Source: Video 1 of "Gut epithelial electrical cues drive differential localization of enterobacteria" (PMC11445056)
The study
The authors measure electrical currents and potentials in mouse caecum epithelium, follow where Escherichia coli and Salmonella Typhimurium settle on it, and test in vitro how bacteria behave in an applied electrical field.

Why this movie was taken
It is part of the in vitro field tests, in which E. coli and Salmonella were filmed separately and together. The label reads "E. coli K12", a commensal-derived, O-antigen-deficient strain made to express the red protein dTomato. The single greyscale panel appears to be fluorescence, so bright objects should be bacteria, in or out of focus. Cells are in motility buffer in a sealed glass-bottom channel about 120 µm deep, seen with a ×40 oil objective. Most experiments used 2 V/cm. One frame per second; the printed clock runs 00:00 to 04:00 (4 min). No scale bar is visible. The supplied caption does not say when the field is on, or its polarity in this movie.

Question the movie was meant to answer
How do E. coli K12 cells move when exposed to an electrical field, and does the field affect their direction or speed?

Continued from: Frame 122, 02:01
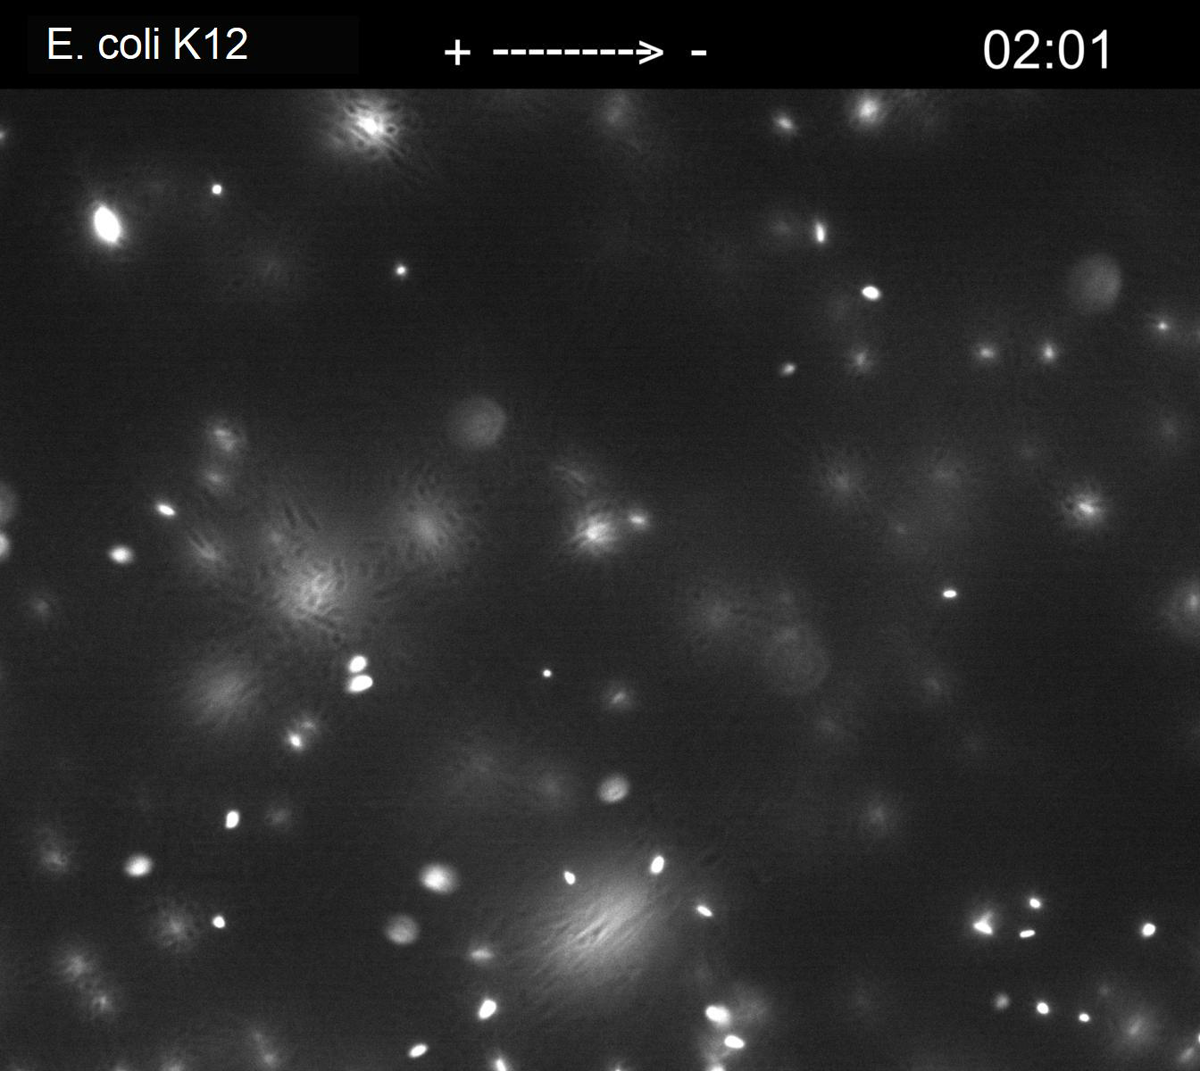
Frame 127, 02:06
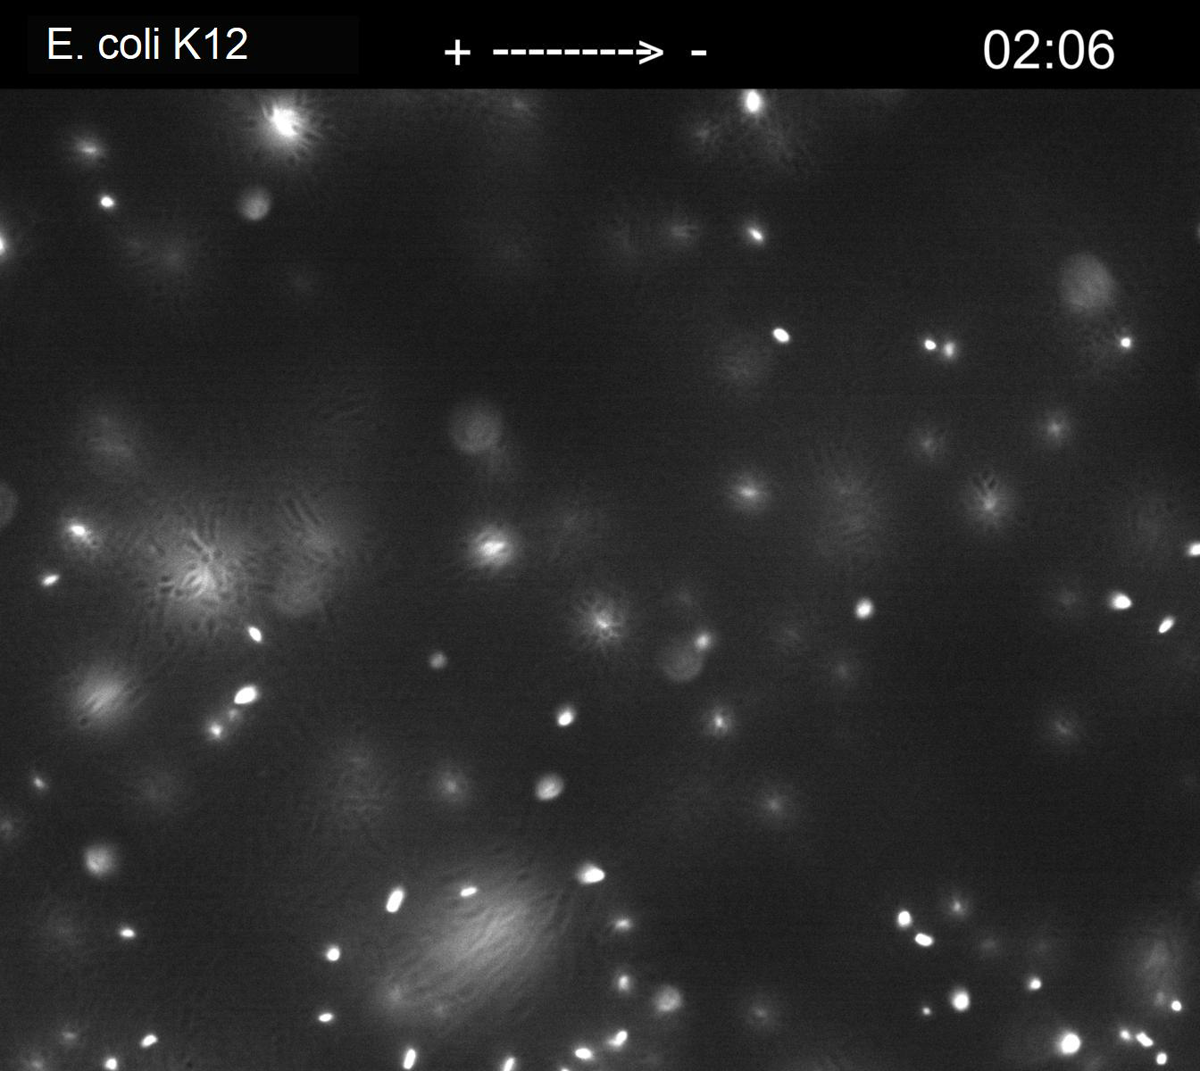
The K12 population has now reversed as a body and streams toward the new positive electrode, so the field's polarity, not the chamber, sets its direction. Free cells keep their old heading and pace until 02:02, make almost no net progress by 02:03, and in the next second are already travelling back at full speed. The marker therefore led the motion by one to two seconds, probably because labelling or switching is not exact; the turn itself takes a second or less.

Single rods, blurred cells and the huge body all turn back at nearly the same time. The body keeps its slant, and the bright cell at the upper edge on the positive side also backs up without swinging round. Swimmers would have had to reorient or reverse their motors; passive carriage needs neither. Electrophoresis and electro-osmotic flow would both reverse, so this does not separate them.

The faint central disc, fixed since about 01:09, comes loose as the field reverses: by 02:03 it shrinks and slips backwards, then sharpens and is carried off with its neighbours. Reversing the pull probably broke a weak hold on glass. The other discs held on glass stay fixed.

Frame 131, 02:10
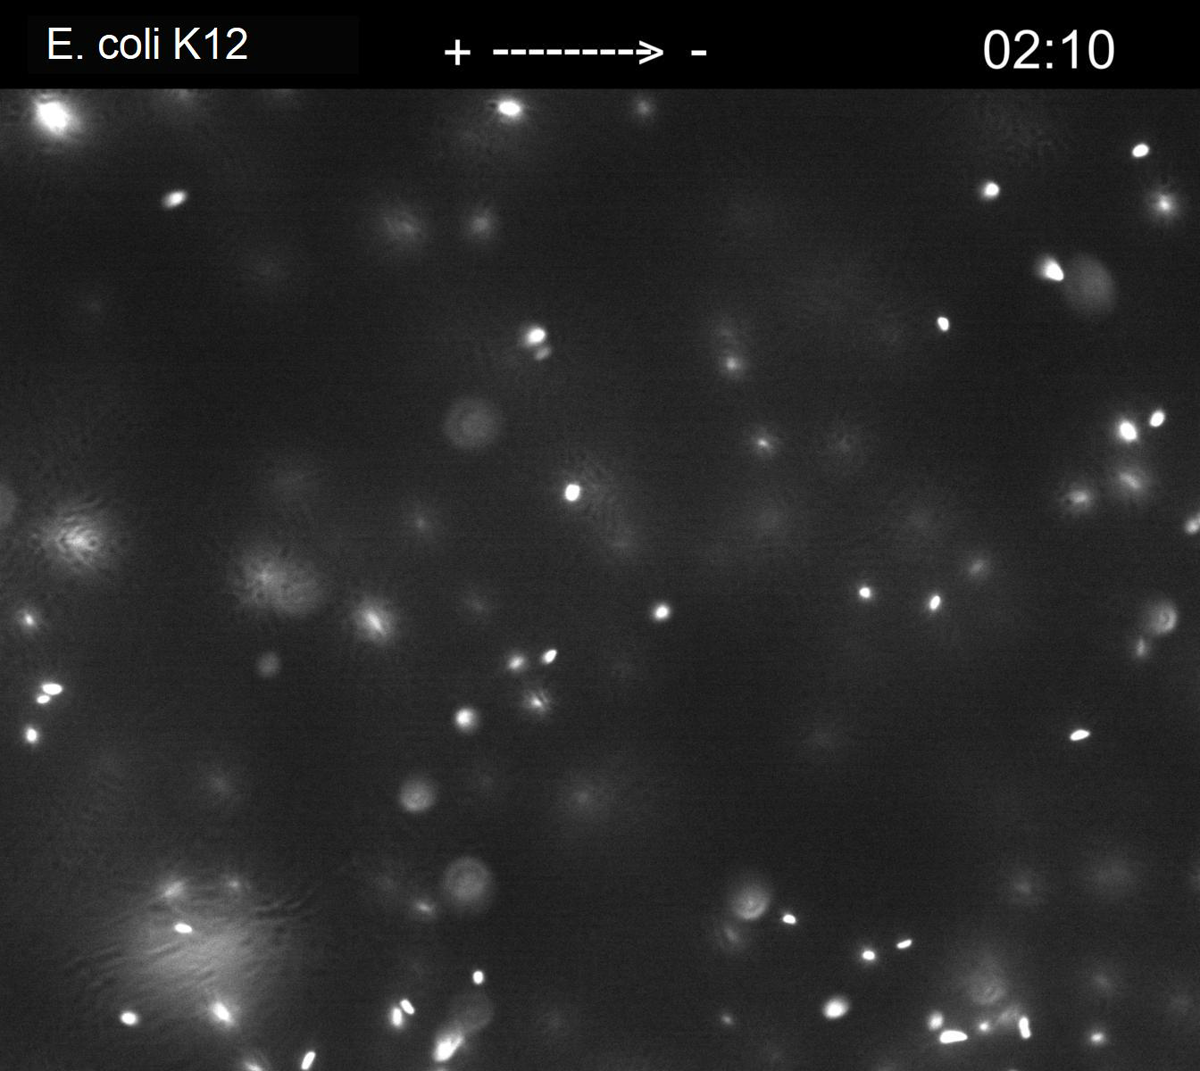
The K12 population keeps streaming toward the new positive electrode at about two body lengths per second or slightly more, with no slowing, reversal or shared alignment. This resembles the pace before the polarity flip, which argues against a steady leak or convection in the channel: either should speed transport one way and slow it the other.

Shear with depth also persists in this direction. Near the huge body, a rod swells into a disc and advances at about half the usual pace, then roughly doubles its speed as it sharpens. Toward the middle, another cell slows by nearly half as it broadens, while cells held on glass stay fixed. Electro-osmotic flow added to electrophoresis would reverse together and keep this gradient.

A rod beside the huge body swings from nearly across the field to oblique, then blurs, yet keeps moving. Three nearby cells travel as a loose group, as neighbours carried passively at a similar depth would.

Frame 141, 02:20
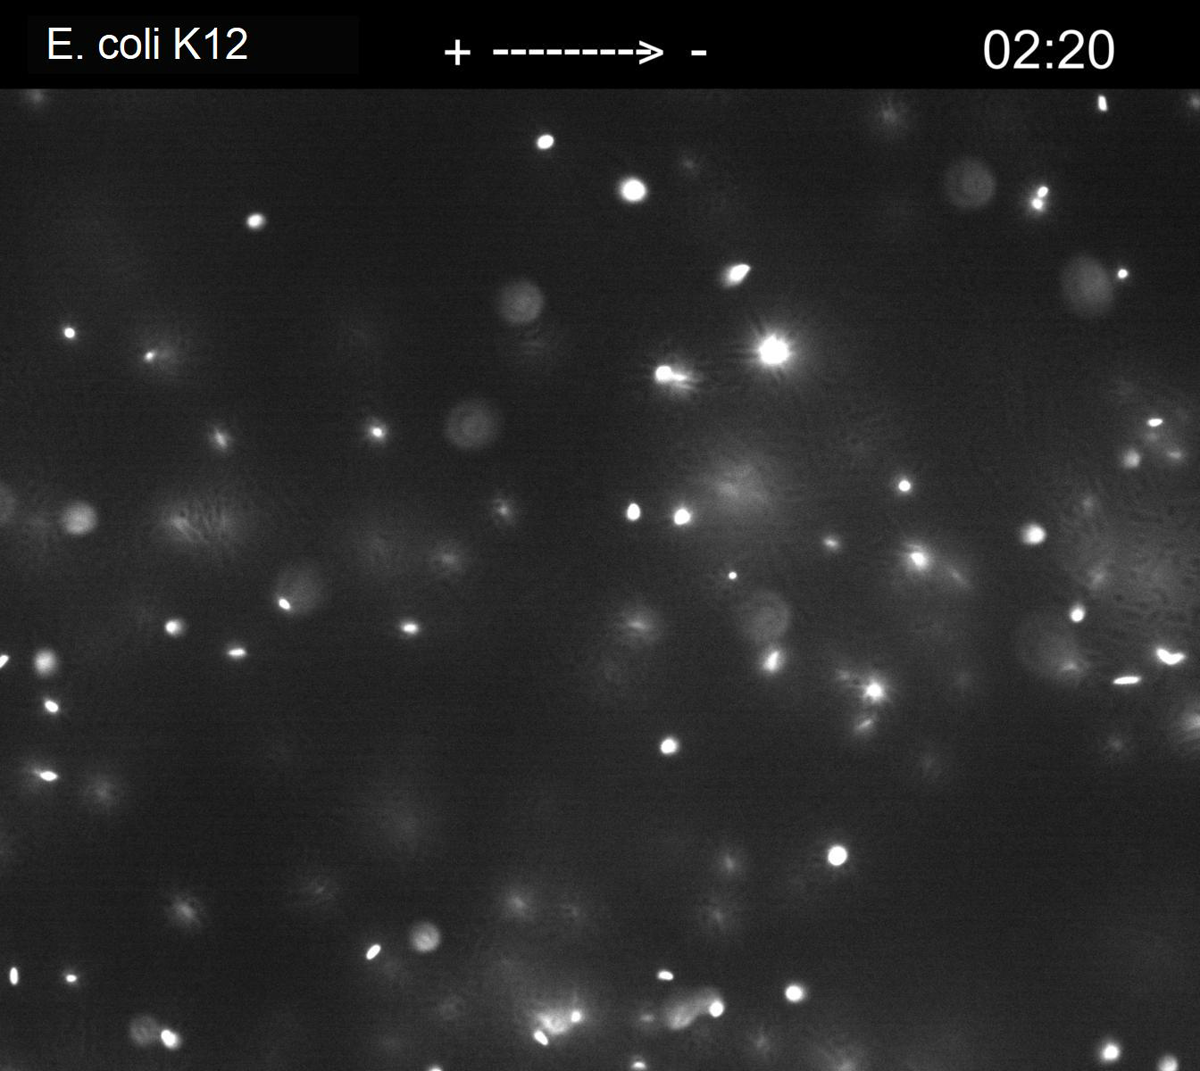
The K12 population keeps streaming toward the positive electrode at about the same pace, with no adaptation some 16 s after the reversal. One cell beside the fixed disc on the negative side gives the clearest link yet between depth and speed. It slows to about a third of its usual pace from 02:12, swells into a disc by 02:14–02:15, then sharpens and regains full speed by 02:17. A brief excursion toward glass would explain both changes; a cell pausing its own swimming would not obviously change focus in step.

A nearby cell goes further: sharp and free at 02:10, it blurs and stops at 02:11, is a disc by 02:12 and then stays put. It has probably attached to glass, as the other fixed discs seem to have done.

A long filament or chain arrives from the negative side, lies almost along the field at 02:17–02:18, then appears as a compact bright spot by 02:20, probably end-on. It keeps pace while turning, so its alignment was transient and did not drive its transport.

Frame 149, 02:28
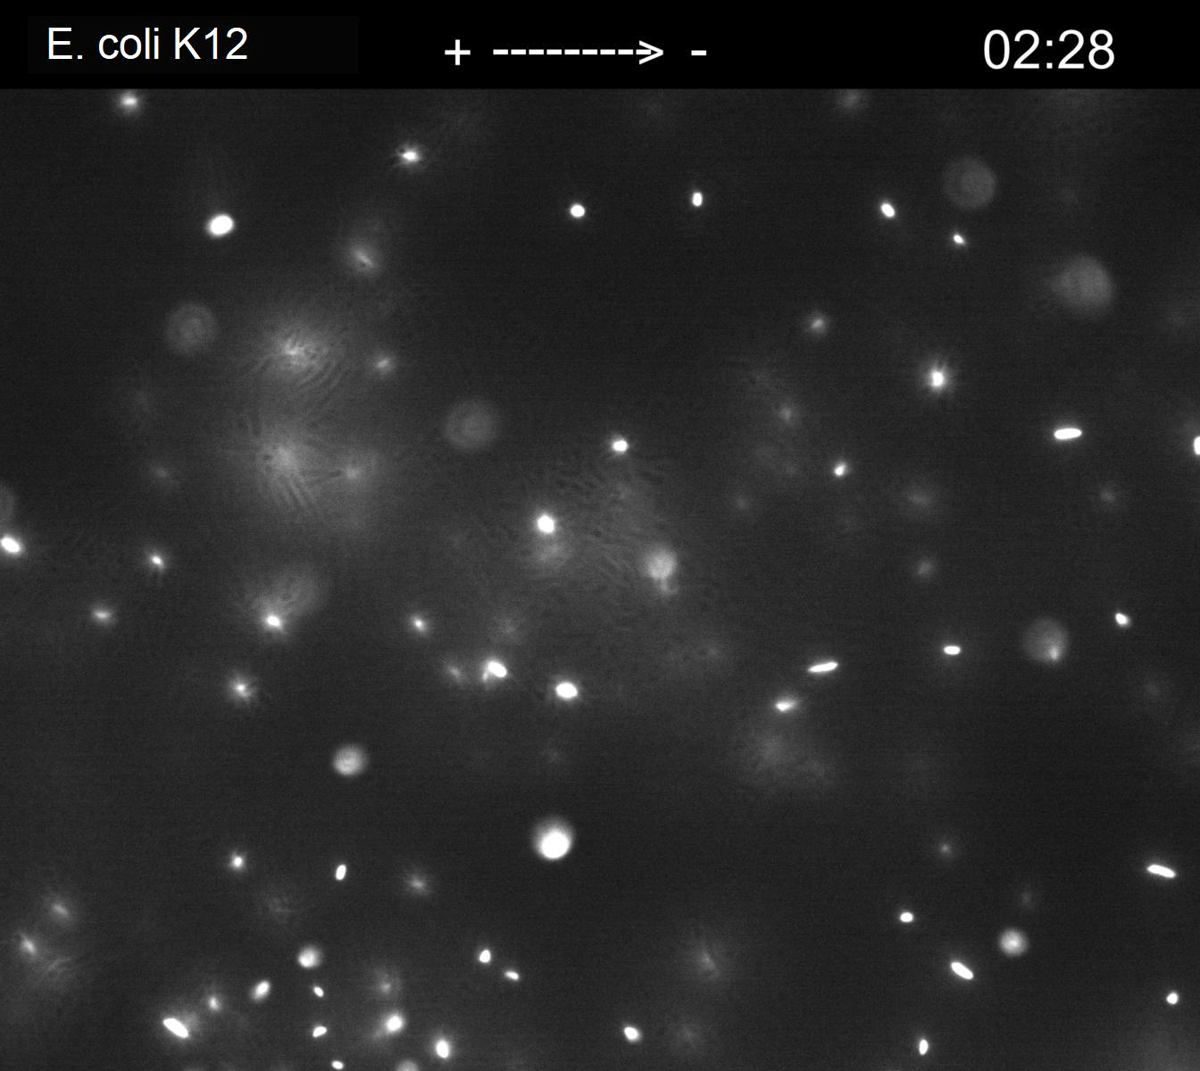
The K12 population keeps streaming toward the positive electrode at about two body lengths per second, unchanged some 24 s after the reversal.

Single cells again trade speed with depth. A disc-like cell near the centre advances less than one body length in the first second, sharpens into a spot by 02:23 at two to three times that pace, then apparently slows and broadens again by 02:28. A disc therefore marks depth, not necessarily attachment, although its lower neighbour stays fixed, probably on glass. A bright cell lower in the field nearly stalls around 02:24 as it swells, then only partly recovers.

The opposite passage also occurs: a rod near the upper centre goes from slightly blurred, through focus, to fringed, and nearly doubles its speed. It swings across the field while accelerating, so alignment is not what speeds it up. A large, hazy body, probably a clump, slightly outpaces many sharp rods. Electro-osmotic shear added to electrophoresis still explains these best, without steered swimming.

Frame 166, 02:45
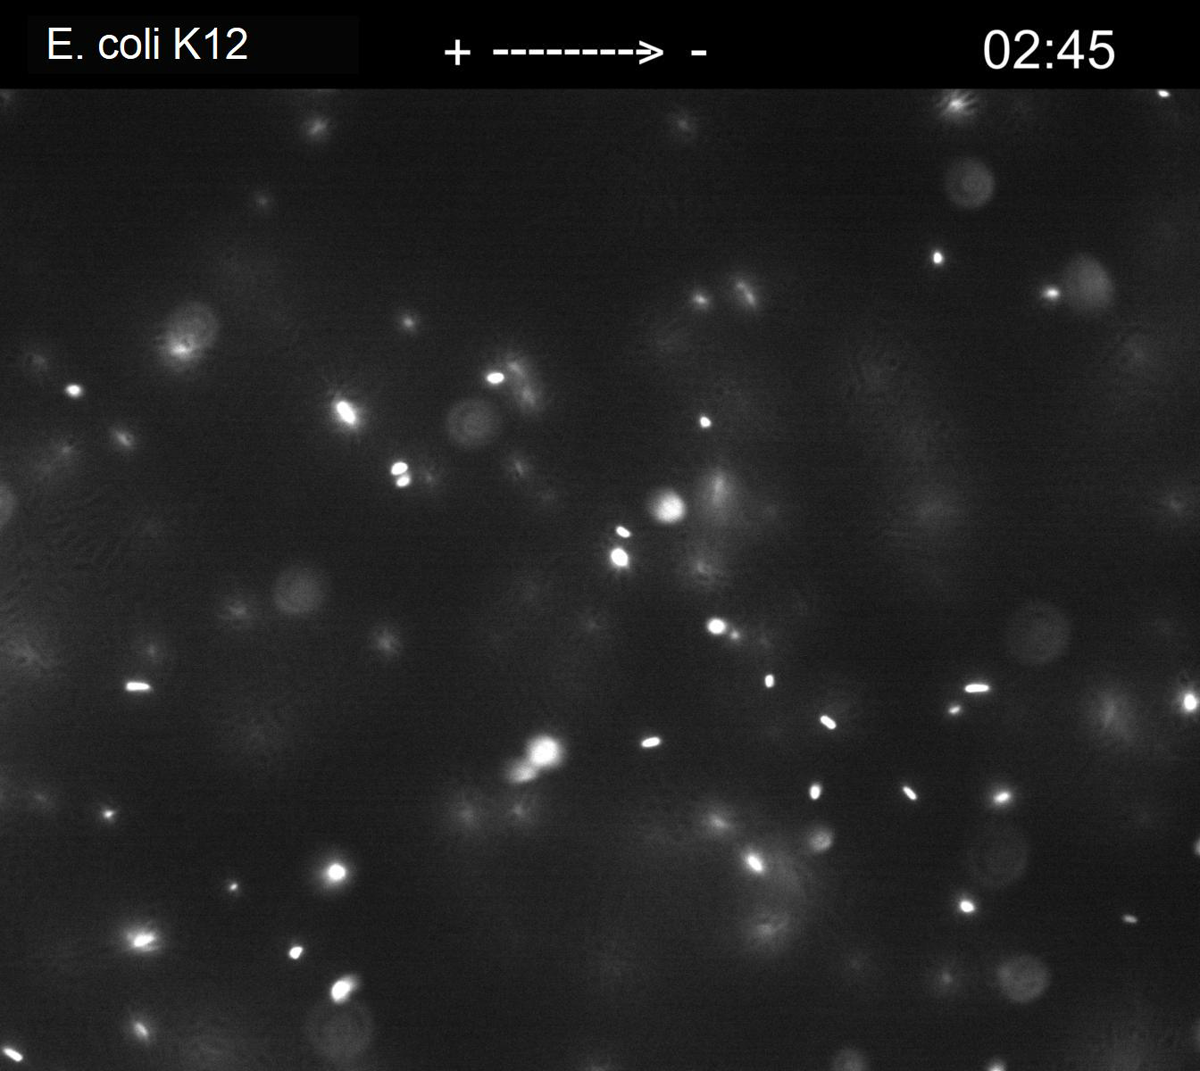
The K12 population keeps streaming toward the positive electrode, with no reversal or shared alignment some 40 s after the flip. Most sharp rods cover one and a half to two body lengths per second, while the hazy bodies near the middle advance faster and leave on the positive side. Large size therefore does not slow transport; these bodies, probably clumps, may lie in faster fluid at another depth.

The cell that had slowed and broadened by 02:28 now stops altogether, and it keeps its place as a disc from 02:29 onward. It was probably carried at full speed, drifted down into slow fluid and was then caught by the glass. A second new disc, in the lower field, is visible by 02:31 and also stays put. Free cells pass over the fixed discs without being held, so the two probably lie at different depths.

A bright disc-like cell in the lower middle speeds up as it sharpens, again fitting shear. Several small cells from the negative side close on a brighter one, which later slows and swells into a disc beside what is probably one of them. That looks like unequal carriage rather than attraction.

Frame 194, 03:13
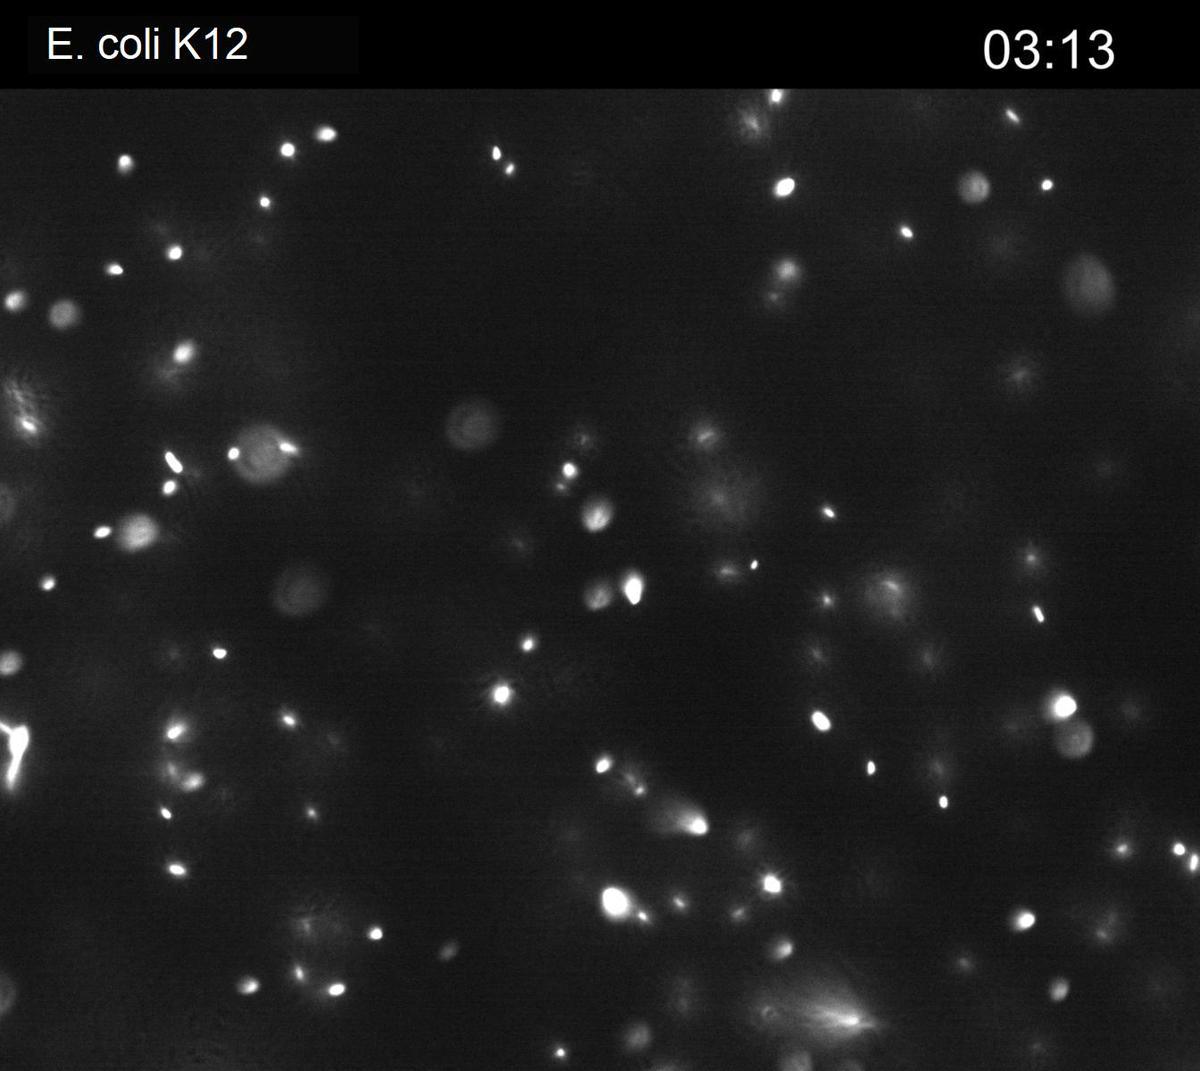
The K12 population has stopped its directed transport and gone back to local jiggling, so the drift needs the field moment by moment. Cells stream toward the positive electrode at nearly the usual pace up to 03:01, when the polarity arrow disappears, and by 03:02 the shared movement is gone. The field is probably off. A huge, hazy body and a bright rod above it, still advancing at 02:59, then stay nearly in place, as drag-dominated bodies should once the pull or flow ends.

By 03:13 small shifts have no shared direction: one central cell edges back toward the former negative side as it sharpens, while the bright rod barely moves. Swimmers should have kept running; these cells show little sign of sustained swimming and no memory of their heading.

The huge body comes partly into focus, and a filament near the former positive side turns and now looks bent, or touches another cell. Both discs that appeared on glass around 02:30 have gone, the one in the lower field by 02:54 and the other, which first brightens and sharpens, by about 03:00. Some contact with glass is therefore probably temporary, and it can end while the field is still on.

